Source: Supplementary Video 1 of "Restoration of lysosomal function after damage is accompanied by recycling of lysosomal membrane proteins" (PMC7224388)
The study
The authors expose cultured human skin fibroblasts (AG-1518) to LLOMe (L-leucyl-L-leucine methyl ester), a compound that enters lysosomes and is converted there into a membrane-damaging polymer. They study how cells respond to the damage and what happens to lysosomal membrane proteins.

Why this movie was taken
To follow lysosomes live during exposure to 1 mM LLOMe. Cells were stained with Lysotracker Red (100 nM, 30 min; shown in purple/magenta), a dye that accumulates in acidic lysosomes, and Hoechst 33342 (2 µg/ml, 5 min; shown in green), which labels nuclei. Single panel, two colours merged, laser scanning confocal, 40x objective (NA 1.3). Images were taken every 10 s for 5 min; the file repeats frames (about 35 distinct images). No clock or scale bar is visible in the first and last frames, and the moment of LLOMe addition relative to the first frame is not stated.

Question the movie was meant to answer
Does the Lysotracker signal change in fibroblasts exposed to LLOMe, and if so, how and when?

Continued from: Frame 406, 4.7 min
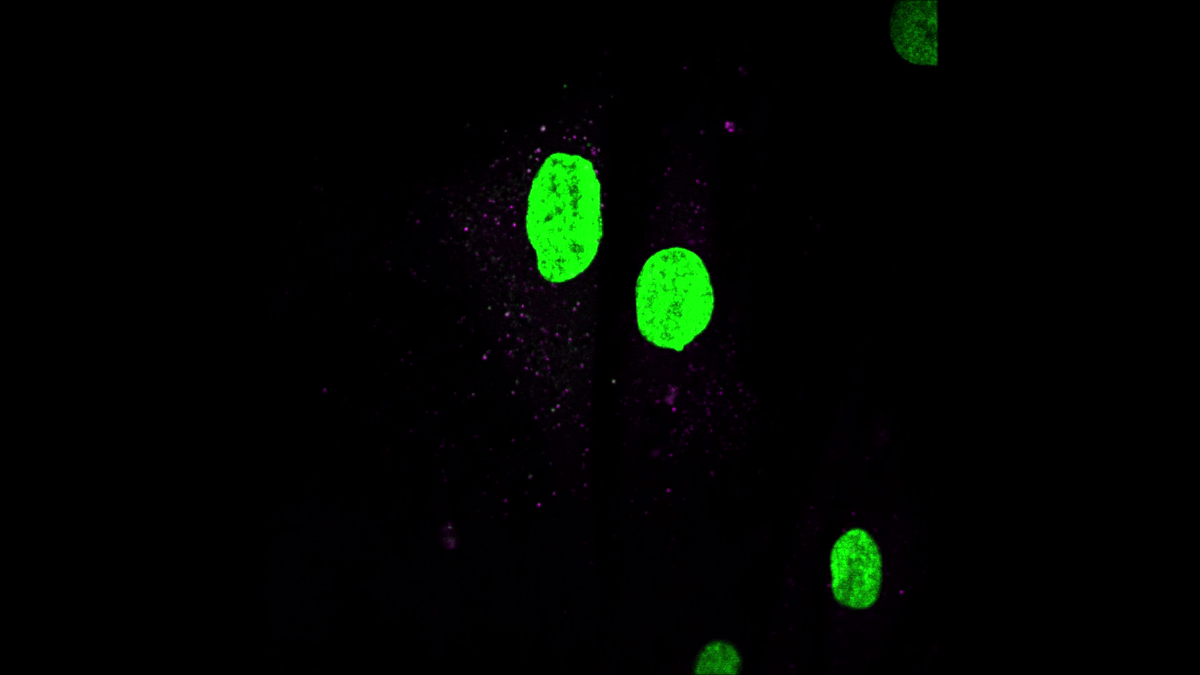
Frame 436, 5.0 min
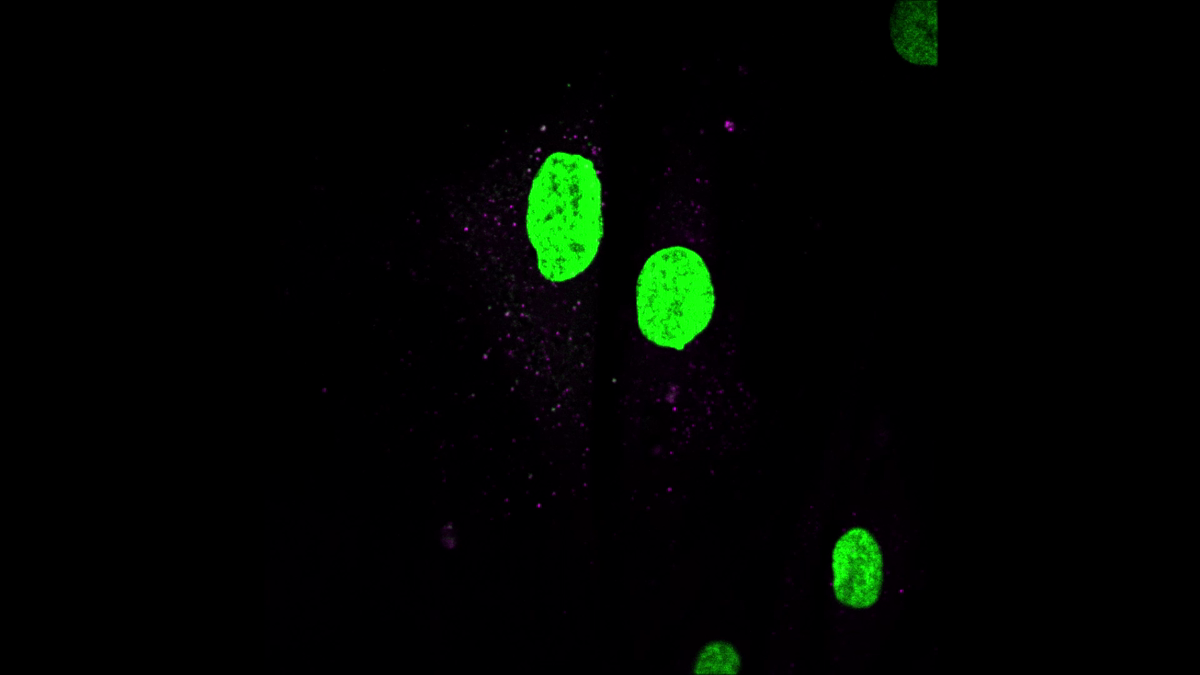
The lysosomes stay de-acidified to the end of the recording, about four minutes after the LLOMe caption, with no clear change over this last interval. The surviving Lysotracker puncta in both central fibroblasts keep their pattern, and the compact body beyond the upper end of the right cell returns to its earlier brightness, so its slight dimming at 4.7 min was probably flicker. The V-ATPase has therefore not visibly rebuilt a proton gradient. The faint haze between puncta ends about 1.5-fold above its 2.6 min level in the central cells and twofold in the lower-right neighbour, still without any matching gain in puncta. Because little free dye may remain to be trapped, early resealing could go unseen.

The central nuclei are saturated with Hoechst, so only the dimmer neighbours can report uptake; the two at the lower edge of the field still brighten slightly. Neither central nucleus shrinks or fragments over this interval, and the right one keeps its small, stable bump. The movie thus supports rapid, sustained loss of lysosomal acidity, probably by proton leak, but leaves enzyme release, repair and eventual cell fate open.

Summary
Fibroblast lysosomes stay acidic while V-ATPase proton pumping outpaces leak across a sealed membrane, and Lysotracker is trapped in that acid. Before LLOMe, both central cells held hundreds of bright puncta around their nuclei, losing only about 6% from 0.0 min to 0.9 min, just after the caption at about 0.8 min. By about 12 s after the caption the lysosomes were losing dye, fastest at the far periphery and in the upper-right neighbour, with a brief cytosolic haze at 1.0 min. A typical punctum lost half its signal by 1.2 min, and by 1.9 min puncta in both central cells kept about a fifth, fading in place and in step. Loss then slowed, and from about 4.0 to 5.0 min a sparse, faint set of puncta remained with no visible recovery, while a very weak diffuse signal crept up. The probable cause, known from other work, is that cathepsin C converts LLOMe into membrane-damaging polymer (PMC12871838), so protons leak faster than they are pumped. Hoechst rose in four of five nuclei during the loss, and no central nucleus condensed or fragmented.

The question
Yes. Lysotracker signal falls sharply in most lysosomes after LLOMe. The puncta remain bright at 0.9 min, are fading at 1.0 min, have lost more than half their signal by 1.2 min and about 80% by 1.9 min, and stay faint at 2.6, 4.0 and 5.0 min. The movie answers whether, how and when clearly for these few cells, timed from a caption that may not mark the exact moment of addition. It answers the cause only partly. The nearly stable baseline and abrupt onset argue against bleaching, but there is no vehicle control, and a small focus change or LLOMe's own weak-base effect could contribute. Dye loss shows lost acidity, not the final pH, the size of the breach or enzyme release.

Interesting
First, nuclear Hoechst brightens as lysosomes lose Lysotracker (0.9 versus 1.9 min), about twofold in the unsaturated lower-right nucleus, while a Hoechst-channel speckle in the left cell's cytoplasm rises about threefold to 1.7 min and then declines. A lysosomal Hoechst pool may be moving to DNA and other sites. Confidence is low to moderate: the upper-right nucleus dims at first, focus may shift, and strong Lysotracker may have hidden weak signal. Unsaturated z-stacks of separate channels, with vehicle and bafilomycin controls, would test it.

Second, some bodies keep signal to 5.0 min, including the compact one beyond the right cell's upper end, and the larger bodies slowly gain Hoechst-channel signal after about 2 min. They may resist LLOMe, or hold bound dye or lipofuscin. The persistence is clear, its cause uncertain. Ratiometric pH probes, galectin-3, a cathepsin C activity probe and unstained controls would separate these.

Third, faint diffuse Lysotracker-channel signal rises 1.5- to 2-fold between 2.6 and 5.0 min, most in the lower-right neighbour, whose nucleus also shifts and narrows by about a tenth from 1.9 min. Dye may be re-entering cytoplasmic membranes while that cell contracts, or focus may be drifting. Confidence is low. Z-stacks, calcium and actin reporters and vehicle controls would test it.

